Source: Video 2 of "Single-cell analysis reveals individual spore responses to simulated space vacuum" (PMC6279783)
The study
The authors expose dormant Bacillus spores to high vacuum that simulates outer space, then use Raman spectroscopy and live-cell microscopy to follow single spores when they are returned to favourable conditions.

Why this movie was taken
It follows individual Bacillus subtilis PS533 (wild-type) spores given 10 days of high vacuum and then dry heat at 140°C for 7 min. The main text cites this movie for vacuum treatment alone; the supplementary legend adds the heat step. The spores lie on a coverslip under a nutrient LB agar pad at 37°C. It is a single-panel, greyscale, transmitted-light view (bright-field according to the methods). There is no fluorescent marker; the brightness of a spore reflects its refractility, which depends on its contents and hydration. The legend gives one frame every 60 s for 10 h, but the file has only about 302 frames, so the real frame interval is uncertain. No clock or scale bar is visible in the frames supplied.

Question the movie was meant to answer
What happens to each treated spore over time on nutrient medium, and do all spores behave alike?

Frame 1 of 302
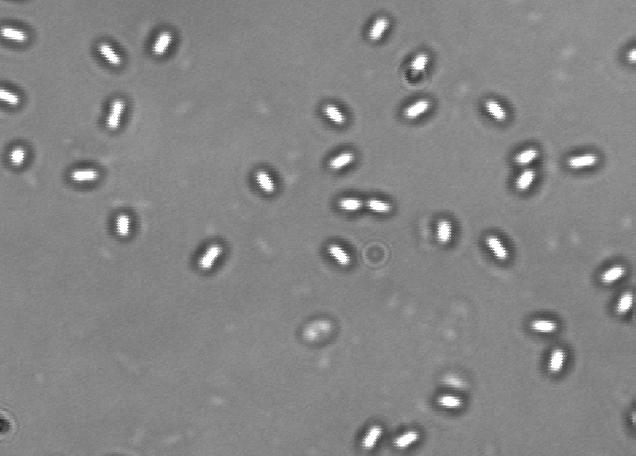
The field holds about 30 *Bacillus subtilis* spores, nearly all still dormant at the start of the record. A spore stays dormant by keeping its core dry and packed with calcium dipicolinate (CaDPA), enclosed by an inner membrane, a peptidoglycan cortex and a protein coat. That dense core bends light strongly, so the bright, compact rods here indicate spores that have kept most of their CaDPA and low core water through the treatment.

From other work, nutrients such as L-alanine act on germinant receptors in the inner membrane. CaDPA then leaves through SpoVA channels, the enzymes CwlJ and SleB digest the cortex, and the core takes up water. The spore loses its refractility within minutes, after which metabolism restarts and a growing cell emerges.

Vacuum and dry heat could damage the receptors, channels, lytic enzymes, membrane or DNA. The movie can separate failure to germinate from failure to grow afterward, spore by spore. Brightness now shows an intact dormant core, not viability: a spore with damaged DNA may still germinate normally and then stall.

One paler, mottled body below the central group may be a spore that has already lost its core contents, or debris out of focus. No spore shows outgrowth yet.

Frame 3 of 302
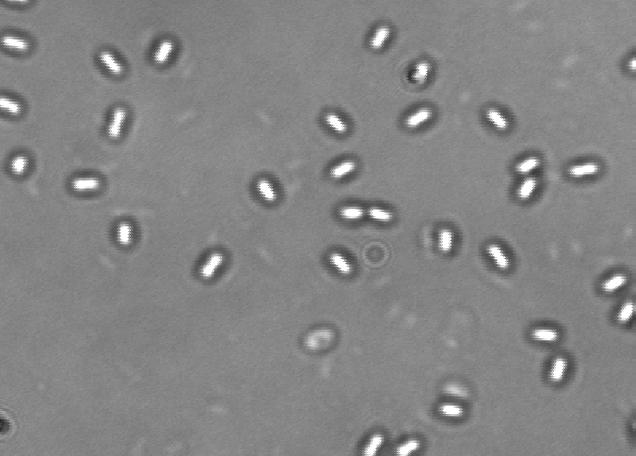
The spores stay dormant over this short interval. Every spore that can be followed keeps its bright core, so none has visibly released most of its CaDPA or taken up enough water to lose refractility. The whole population moves together by less than a spore length, which is stage or pad drift rather than motility; dormant spores have no means of moving.

This says little yet about damage. In other work, even healthy *B. subtilis* spores wait a variable time between meeting nutrients and rapid CaDPA release, partly because they differ in germinant receptor number. Two frames cannot separate that normal lag from injury by vacuum or heat.

The pale, mottled body drifts with the spores, so it lies in the sample, though it could still be a spore that has lost its core contents or debris. The dark spot touching one upper spore stays put as that spore drifts, so it is an optical blemish, not part of the spore or a sign of germination.

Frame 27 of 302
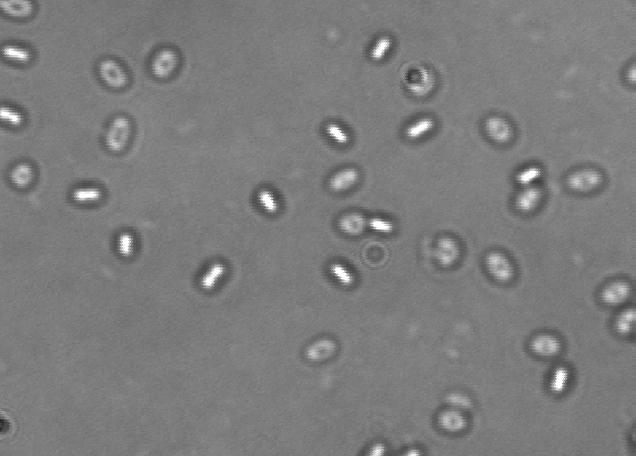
About half the spores germinate over this interval: 17 of the 30 that can be followed lose their bright cores and become pale, rounder bodies. They have probably released their CaDPA and taken up water; the wider outline fits cortex digestion letting the core expand, though lower refractility also changes the apparent outline. Receptors, SpoVA channels and lytic enzymes therefore probably still work in these spores despite the treatment.

The spores start at different times, but each one, once started, falls from bright to pale within roughly 4 to 8 frames. The variation is therefore mostly in the waiting time. In three touching pairs one spore has germinated while its neighbour stays bright, so local nutrient supply is an unlikely cause; receptor number or unequal damage is more plausible.

The pale body below centre now matches these germinated spores, which favours a spore that lost its CaDPA before the recording. No spore has elongated, so outgrowth is untested.

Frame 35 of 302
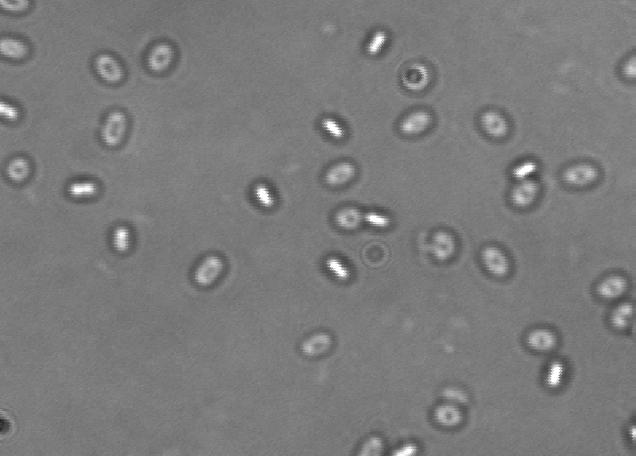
Germination continues spore by spore. Three more *B. subtilis* spores, and probably a fourth cut off by the lower edge, lose their bright cores and become pale and wider, so the ones still waiting include spores that are slow but not blocked. They have probably released their CaDPA and hydrated.

The pace differs between them: the isolated spore to the left of the central group drops from bright to pale within about two frames, whereas the one just below the dark optical spot fades over about five or more. Such differences could reflect how quickly SpoVA channels empty the core or CwlJ and SleB digest the cortex. The brief brightening midway affects already germinated spores too, so it is a focus shift, not recovered refractility.

About eleven spores stay bright, including the dormant partner in each of the three touching pairs, which again argues against uneven nutrient supply. Whether these are superdormant or damaged remains open. The germinated spores have not elongated, so regrowth is still unproven.

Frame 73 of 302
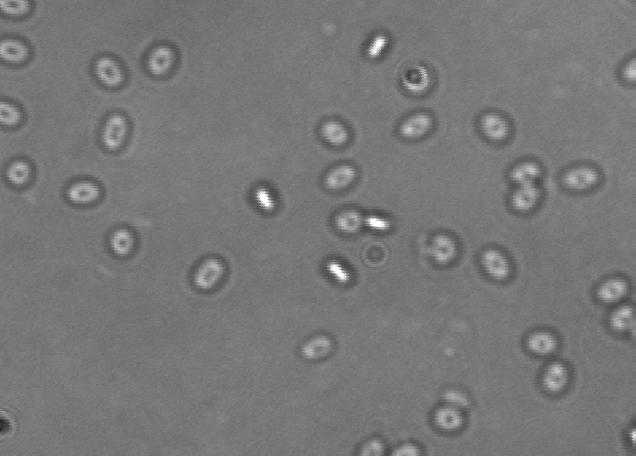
Seven of the roughly twelve *B. subtilis* spores still bright now germinate, one after another, so most late spores were delayed rather than blocked. The spore left of centre that had already begun to dim goes pale first, and the others follow at staggered times until about frame 67. Each ends as a pale, wider body, consistent with CaDPA loss, core hydration and cortex digestion. Once committed, most finish within about six frames, however long they waited, so the delay again lies before rapid CaDPA release, probably in receptor signalling or SpoVA opening.

In two of the three touching pairs, the bright partner has caught up. Four spores fully in view and one cut off at the edge remain bright; they could be superdormant or damaged.

None of the germinated spores has elongated, even those pale since before frame 27. This growing gap suggests slow metabolic restart or repair after the treatment, but the uncertain frame interval prevents calling it abnormal.

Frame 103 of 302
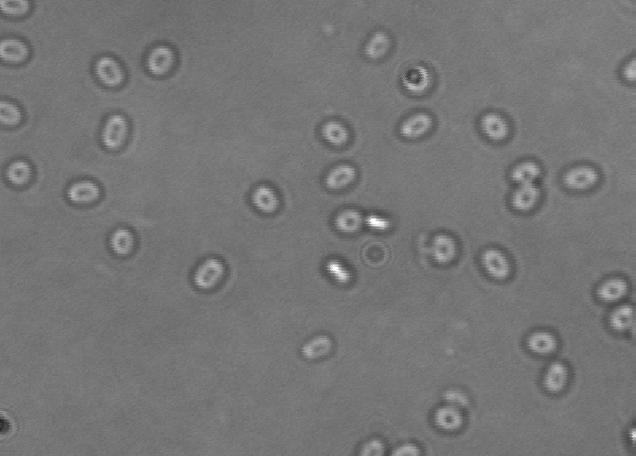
Two of the four dormant *B. subtilis* spores fully in view now germinate, so even very late spores can still carry out the process. The one left of the central group is half-dimmed by frame 78 and pale by 83. The uppermost one stays bright through 88 and is already pale by 93, implying fast CaDPA loss and core hydration after a long wait. This supports a delay in triggering rather than weak release or cortex digestion. The unreleased partner in the touching pair, the spore just below it and the one cut off at the edge remain bright.

The germinated spores still do not elongate, including those pale for more than 75 frames. If the file spans the full 10 h, about 3.4 h have passed, longer than healthy spores usually need for outgrowth in rich medium. The block therefore probably lies after germination, in metabolic restart or repair. Dry heat is known to damage spore DNA, but damaged proteins are also possible, and these images cannot tell them apart.

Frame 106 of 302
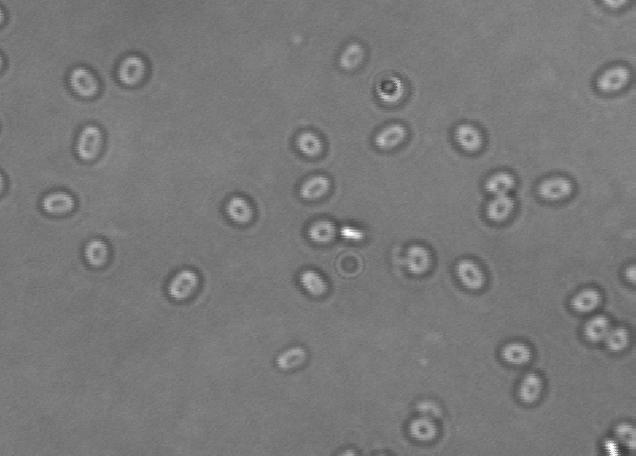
One more very late *B. subtilis* spore germinates: the spore just below the remaining mixed pair stays bright through frame 104, dims at 105 and is pale by 106. After more than 100 frames of waiting, it has probably emptied its CaDPA and begun taking up water within about two frames, as quickly as some early germinators. Its SpoVA channels therefore probably still work, and its delay most likely lay in triggering them, through few or damaged germinant receptors.

The new germinant is still fairly evenly filled, without the dark centre of most older germinated bodies, so its cortex digestion and core swelling may be incomplete.

Only the bright partner in the central pair and the spore at the lower edge remain visibly dormant. The edge spore, now more in view, also lies against a germinated neighbour, another sign that local nutrients are not limiting. No germinated spore has elongated.

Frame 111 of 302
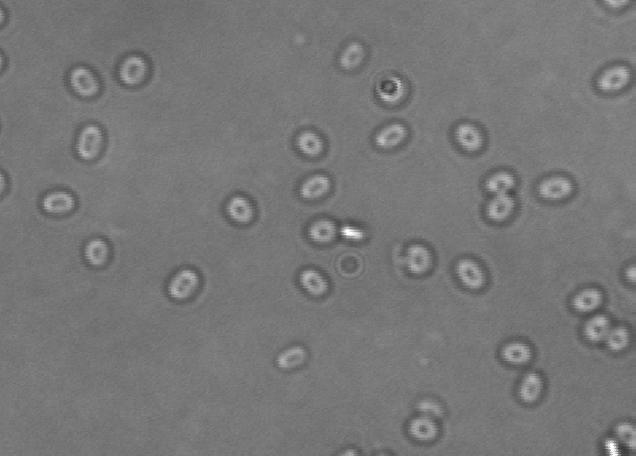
The newest germinant, just below the mixed central pair, appears to complete its transition. Its evenly filled body of frame 106 becomes slightly broader and gains a darker centre by frame 111, so it now resembles the older germinated spores. This fits continued cortex digestion by CwlJ and SleB, which lets the core take up more water and expand after CaDPA loss. The change is small, so a slight focus difference could contribute. If it is real, this spore's lytic enzymes probably survived the treatment too, and its long delay lay in triggering.

No other *B. subtilis* spore visibly changes state. The bright partner in the central pair and the spore at the lower edge keep their refractile cores. The germinated spores neither elongate nor shed their coats, so the hold before outgrowth persists. Their outlines also remain intact, with no visible lysis, but that does not show whether they are metabolically active, repairing damage or dead.

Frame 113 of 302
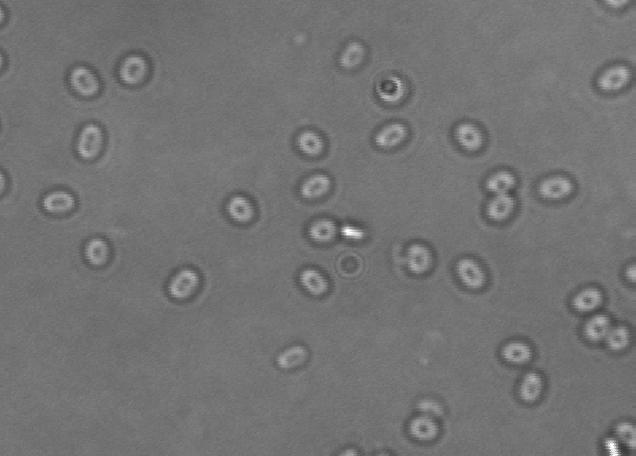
The *B. subtilis* spores do not visibly change state over these two frames. The bright partner in the central mixed pair and the spore at the lower edge keep their refractile cores, so neither has begun the rapid CaDPA release that took other late spores only a few frames. They are still waiting at or before that trigger.

The newest germinant, just below the mixed pair, keeps its darker centre through frame 113. This modestly strengthens the view that its core really did swell after cortex digestion, although three similar frames cannot rule out a lasting focus difference.

The other germinated spores keep their size and outline, including the touching pairs, with no elongation, coat shedding or lysis. So short an interval adds almost nothing to the case for a block after germination, and does not distinguish slow repair from death.

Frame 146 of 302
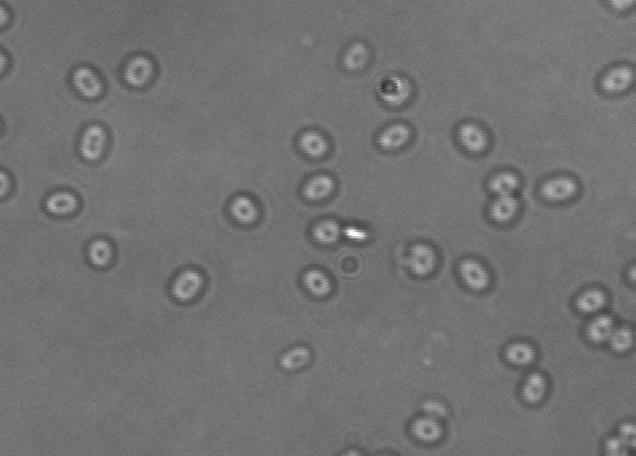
The spore at the lower right edge finally germinates, leaving the bright partner in the central mixed pair as the only visibly dormant *B. subtilis* spore. The edge spore keeps its refractile core through frame 129, but that brightness is gone by about 135, and by 146 it is as pale as its germinated neighbour. It has probably released its CaDPA and hydrated within a few frames after a very long wait, again pointing to slow triggering rather than failed SpoVA channels. The last bright spore may likewise be only slow, so "superdormant" or "damaged" is still a guess.

The newest germinant below the mixed pair keeps its darker centre throughout, which favours real core swelling over a passing focus change.

No germinated spore elongates, divides or visibly lyses. If the file spans 10 h, about 4.8 h have passed, so nearly complete germination without outgrowth strengthens the case for a block in metabolic restart or repair; its molecular cause remains unseen.

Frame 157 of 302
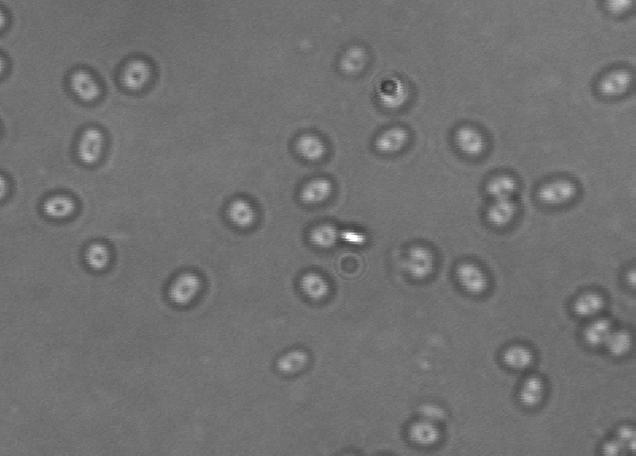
The *B. subtilis* spores do not visibly change state. The bright partner in the central mixed pair remains dormant: it dims around frame 153 but is bright again by 157. Every germinated body changes contrast at the same time, so this is a focus shift. An aborted germination is unlikely, since a spore that had emptied its CaDPA and hydrated would not regain refractility on this medium.

The same focus shifts correct an earlier reading. The dark centres of the germinated spores turn bright at frame 148 and return by 150, so the dark centre that appeared in the newest germinant, below the mixed pair, is weak evidence for core swelling. That spore does now change with focus just as its older neighbours do, which suggests a similarly hydrated interior.

No germinated spore elongates, sheds its coat or visibly lyses. The hold after germination continues, at about 5.2 h if the file spans 10 h, with slow repair and death still indistinguishable.

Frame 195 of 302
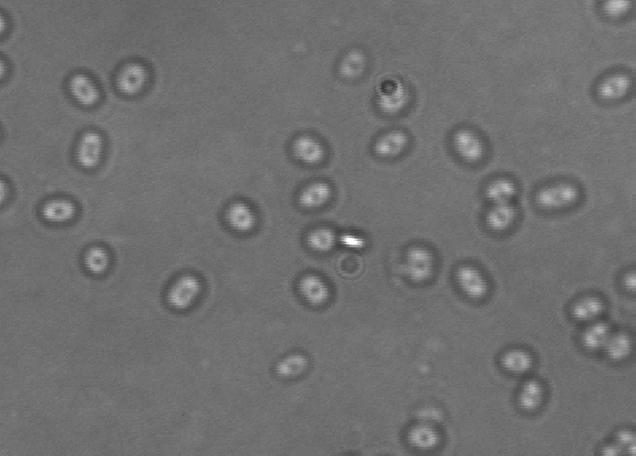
The last bright spore in the central mixed pair stays dormant through all 38 frames, its refractile core showing no lasting loss of CaDPA. Its touching neighbour germinated long ago in the same medium, so the hold still lies within this spore, whether from too few germinant receptors or from damage.

A few germinated *B. subtilis* spores may be starting to enlarge. The late germinant below the mixed pair and the top spore of the central column gain about 10% in outline area, while most neighbours change by only a few per cent. The spore just right of the upright touching pair also looks slightly longer, and the one above and left of that pair a little more oval. If real, this would mean restarted metabolism and new wall synthesis, so a slow recovery rather than death in those cells. The unequal gain argues against a simple focus change, but it is small enough to remain a hint.

Most others keep their size, and none clearly emerges from its coat, divides or lyses. At about 6.5 h, if the file spans 10 h, the population is still largely held after germination.

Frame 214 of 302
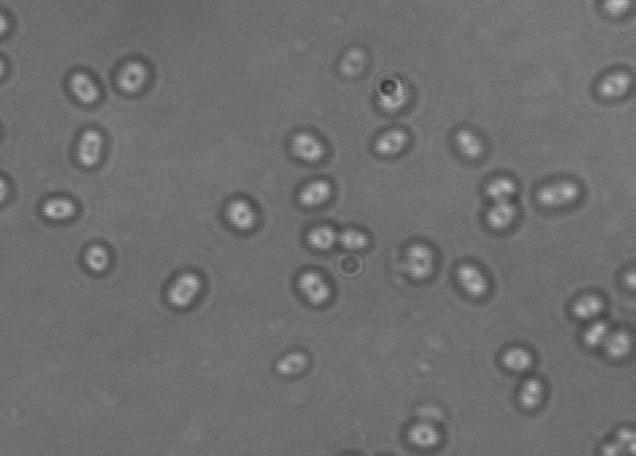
The last visibly dormant *B. subtilis* spore, in the central mixed pair, finally germinates. It keeps its refractile core through frame 198, dims by 201 and is pale by 205, then broadens slightly, consistent with fast CaDPA release followed by hydration. Every spore that can be followed has now germinated, so none was permanently blocked; this one's long wait probably came from weak triggering.

A germinated spore up and left of the upright touching pair now behaves differently. It brightens and narrows in the single frame 211, and from 212 its bright outline is about a quarter smaller with a weaker halo, while its neighbours stay unchanged, so a general focus shift is unlikely. It has probably lost turgor, its contents briefly concentrating and then leaking through a failed membrane or wall, though tilting is possible. One member of the lower-right cluster also narrows abruptly at 212 into a single bright streak, perhaps starting the same change.

The late germinant below the mixed pair and the top spore of the central column gain another 13% or so in outline area, which strengthens the hint of early growth in both, but no cell clearly outgrows.

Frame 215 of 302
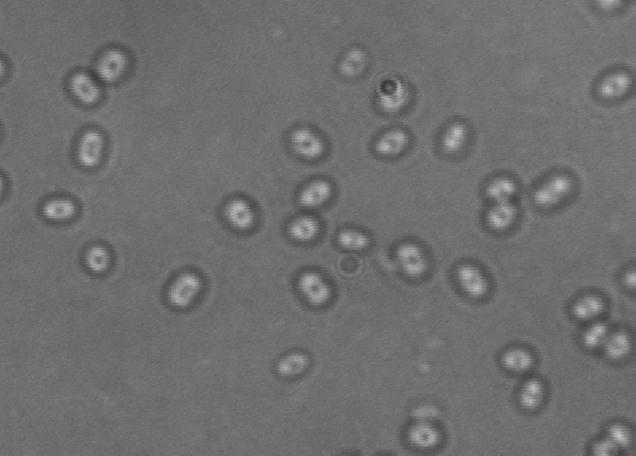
Several germinated *B. subtilis* spores are displaced, but none visibly advances toward growth. Within one frame, one member of the central pair separates from its partner, a spore at upper left comes to rest against its neighbour, and others shift or turn. The movers and a faint speck near the top all shift in roughly the same direction while most spores stay fixed. This favours passive drag, probably by a slipping pad or liquid film on loosely attached spores; flagellar motility or independent pushing by growing cells would not normally share one direction. The clean separation of the central pair shows that touching spores need not be firmly bound.

The spore up and left of the upright touching pair moves and swings its long axis, staying small. Its contrast fell in place three frames before this jump, so the move did not cause the change. Tilting as it worked loose remains possible, but loss of turgor or contents is still the likelier reading.

No clear elongation or division is visible, so the hold after germination continues.

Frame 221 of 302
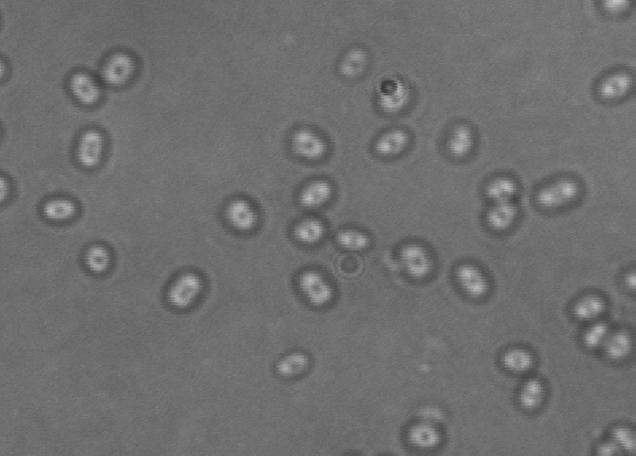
The germinated *B. subtilis* spores remain largely held before outgrowth, but the one just right of the upright touching pair now looks like a good candidate for recovery. It is visibly longer than its neighbours, building on the hint at frame 195, and would need restarted metabolism and new wall synthesis to lengthen. In these six frames, though, it mainly swings its long axis back toward where it lay before the jump, with any added length too small to separate from that turn, so I would call outgrowth possible but not proven.

The loosely attached spores and the faint speck near the top now creep slowly back, recovering roughly a third or more of the displacement most of them made at frame 215, while most spores stay fixed. Such a shared recoil fits a pad or film that slipped and then relaxed, and argues further against motility. The spore up and left of the upright pair drifts back with them but does not regain its former size or contrast, so a lasting loss of turgor or contents explains its shrinkage better than tilting. No cell visibly divides.

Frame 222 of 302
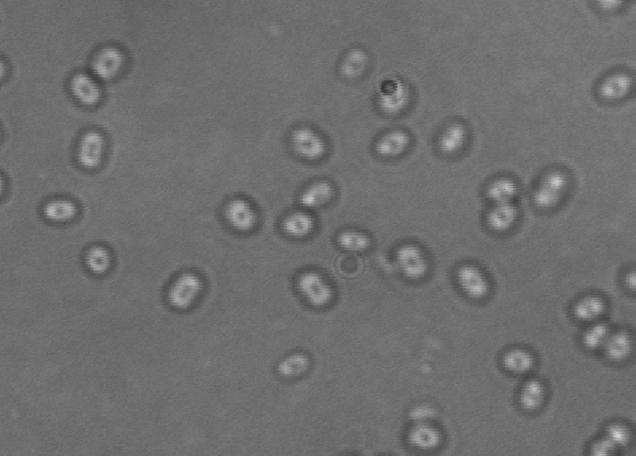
The germinated *B. subtilis* spores do not visibly advance in this single frame; the loosely attached ones are dragged again. The upper member of the upper-left pair, the lower member of the central pair and the spore up and left of the upright touching pair all shift the same way as the faint speck, while most spores stay fixed. Passive flow or pad slip still explains this better than motility.

The outgrowth candidate just right of the upright pair swings steeply toward upright yet keeps about the same length. Its extra length is therefore less likely to be an effect of viewing angle, which modestly supports earlier wall synthesis and metabolic recovery. One end now looks like a brighter, rounder lobe, possibly a cell emerging from its coat, though tilt could produce this too.

The spore just above the dragged member of the central pair abruptly loses about a quarter of its contrast as that neighbour slides against it, leaving one pole bright and the rest pale. It may have tilted, or its envelope may have given way so that contents leaked, as suspected for the spore that shrank at frame 211. No cell visibly divides.

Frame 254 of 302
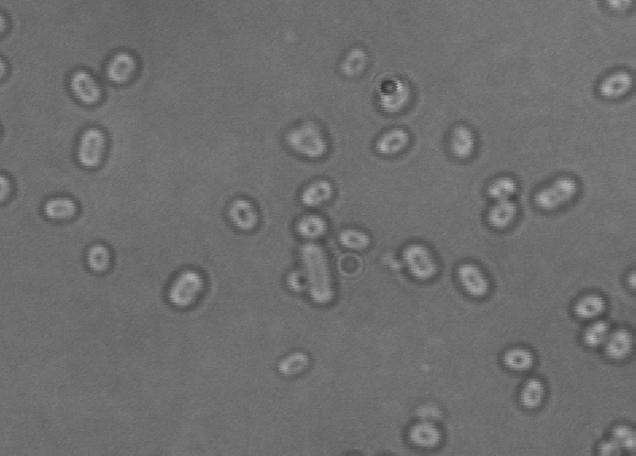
One *B. subtilis* spore now clearly completes outgrowth. The germinated spore below the central pair lengthens steadily to frame 240, then between 240 and 241 it swings upright and appears as a paler, smooth-sided rod beside a small rounded body. That one-frame change is probably the cell springing out of its coat; elsewhere, the burst from the coat is also a jump in size (PMC3607599). By 254 it is between 1.6 and 1.9 times its length at 222, which needs restarted metabolism, protein synthesis and new wall. It is the very late germinant of frame 106, so slow triggering does not predict failure afterward.

The top spore of the central column bulges to one side from about frame 238 and is triangular by 249, probably because it too is opening its coat.

The spore left of the central group fares worse. It enlarges until 242, then within two frames shrinks by about a fifth, loses much of its contrast and gains a dark centre. No cell emerges beside it, so its wall or membrane probably failed during early growth. The spore that paled at 222 has not recovered either.

The treated spores therefore diverge after germination: one grows, some probably collapse, and most stay short at about 8.4 h, if the file spans 10 h, slow or dead.

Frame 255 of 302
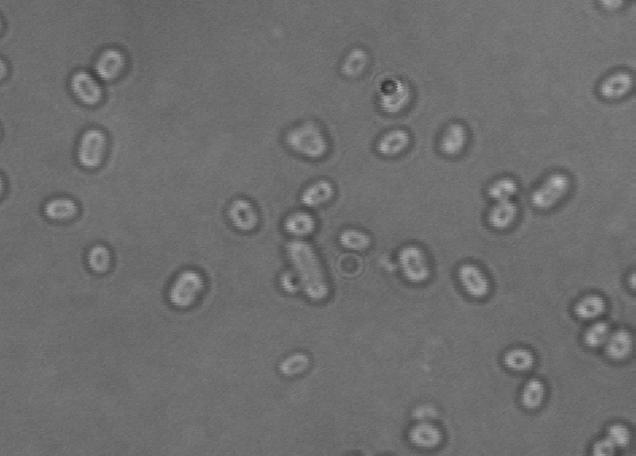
The *B. subtilis* cells make no visible progress in growth over this single frame; the loosely attached ones are dragged again. The upper member of the upper-left pair, the lower member of the central pair and several others shift or turn in the same direction as the faint speck near the top, while most spores stay fixed. This again fits a slipping pad or liquid film rather than motility.

The outgrown cell turns as a straight rod: its upper pole swings along with the spore touching it, while its lower pole moves only about half as far, and its length is unchanged. The small rounded body stays against its side as it turns, which modestly supports a shed coat still attached to the cell, though both could simply be carried together.

The triangular spore neither moves nor changes shape, so its bulge is not a passing tilt. The candidate beside the upright touching pair swings more upright without lengthening. No cell visibly divides or lyses.

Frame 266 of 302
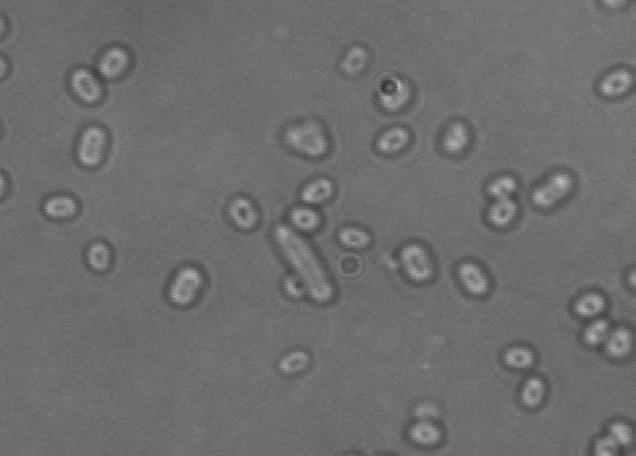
The outgrown *B. subtilis* cell is now growing vegetatively: it lengthens by nearly half from frame 255 to 266 while keeping nearly the same width. That pattern fits wall being inserted along the cylinder, guided in other work by MreB, and sustained metabolism and protein synthesis. Its length would double in roughly 20 frames, or about 40 min if the file spans 10 h. Untreated cells in the companion movie double in about 45 min if that file spans 5 h, so once out of its coat this cell does not appear slowed, though the frame intervals are uncertain. No septum is visible.

Most of the extension appears at the upper pole, which slides past the touching spore as that spore shifts and turns aside. Unlike the earlier shared drift, this is probably growth pushing a neighbour, although the slow recoil of the loose spores adds to the movement. The small rounded body follows the lower part of the rod, strengthening the case for an attached shed coat.

The triangular spore and the lobed candidate beside the upright touching pair do not clearly enlarge. The other germinated spores stay short, so recovery differs sharply between neighbours on the same medium.

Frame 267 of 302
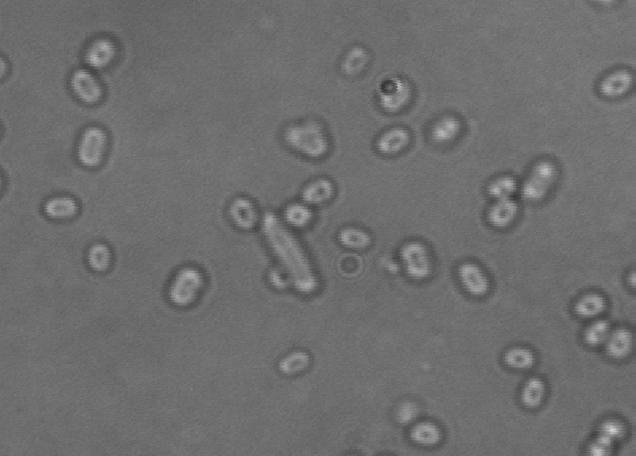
The outgrown *B. subtilis* cell makes no measurable growth in this single frame; it is carried bodily, both poles moving together at nearly constant length. The small rounded body travels the same distance at its side, further support for an attached shed coat, though shared drag could also carry it.

Since both poles move, the rod is not firmly anchored at either end. The upper-left pair's upper member, the lobed candidate and the faint speck shift the same way, again fitting a slipping film or pad rather than motility.

The lobed candidate swings against the upright touching pair, keeping its length and a bright lobe at each end. The lobes therefore probably belong to the cell, perhaps as coat remnants at its poles, but growth remains unproven. The triangular spore stays fixed and unchanged, and no cell visibly divides or lyses.

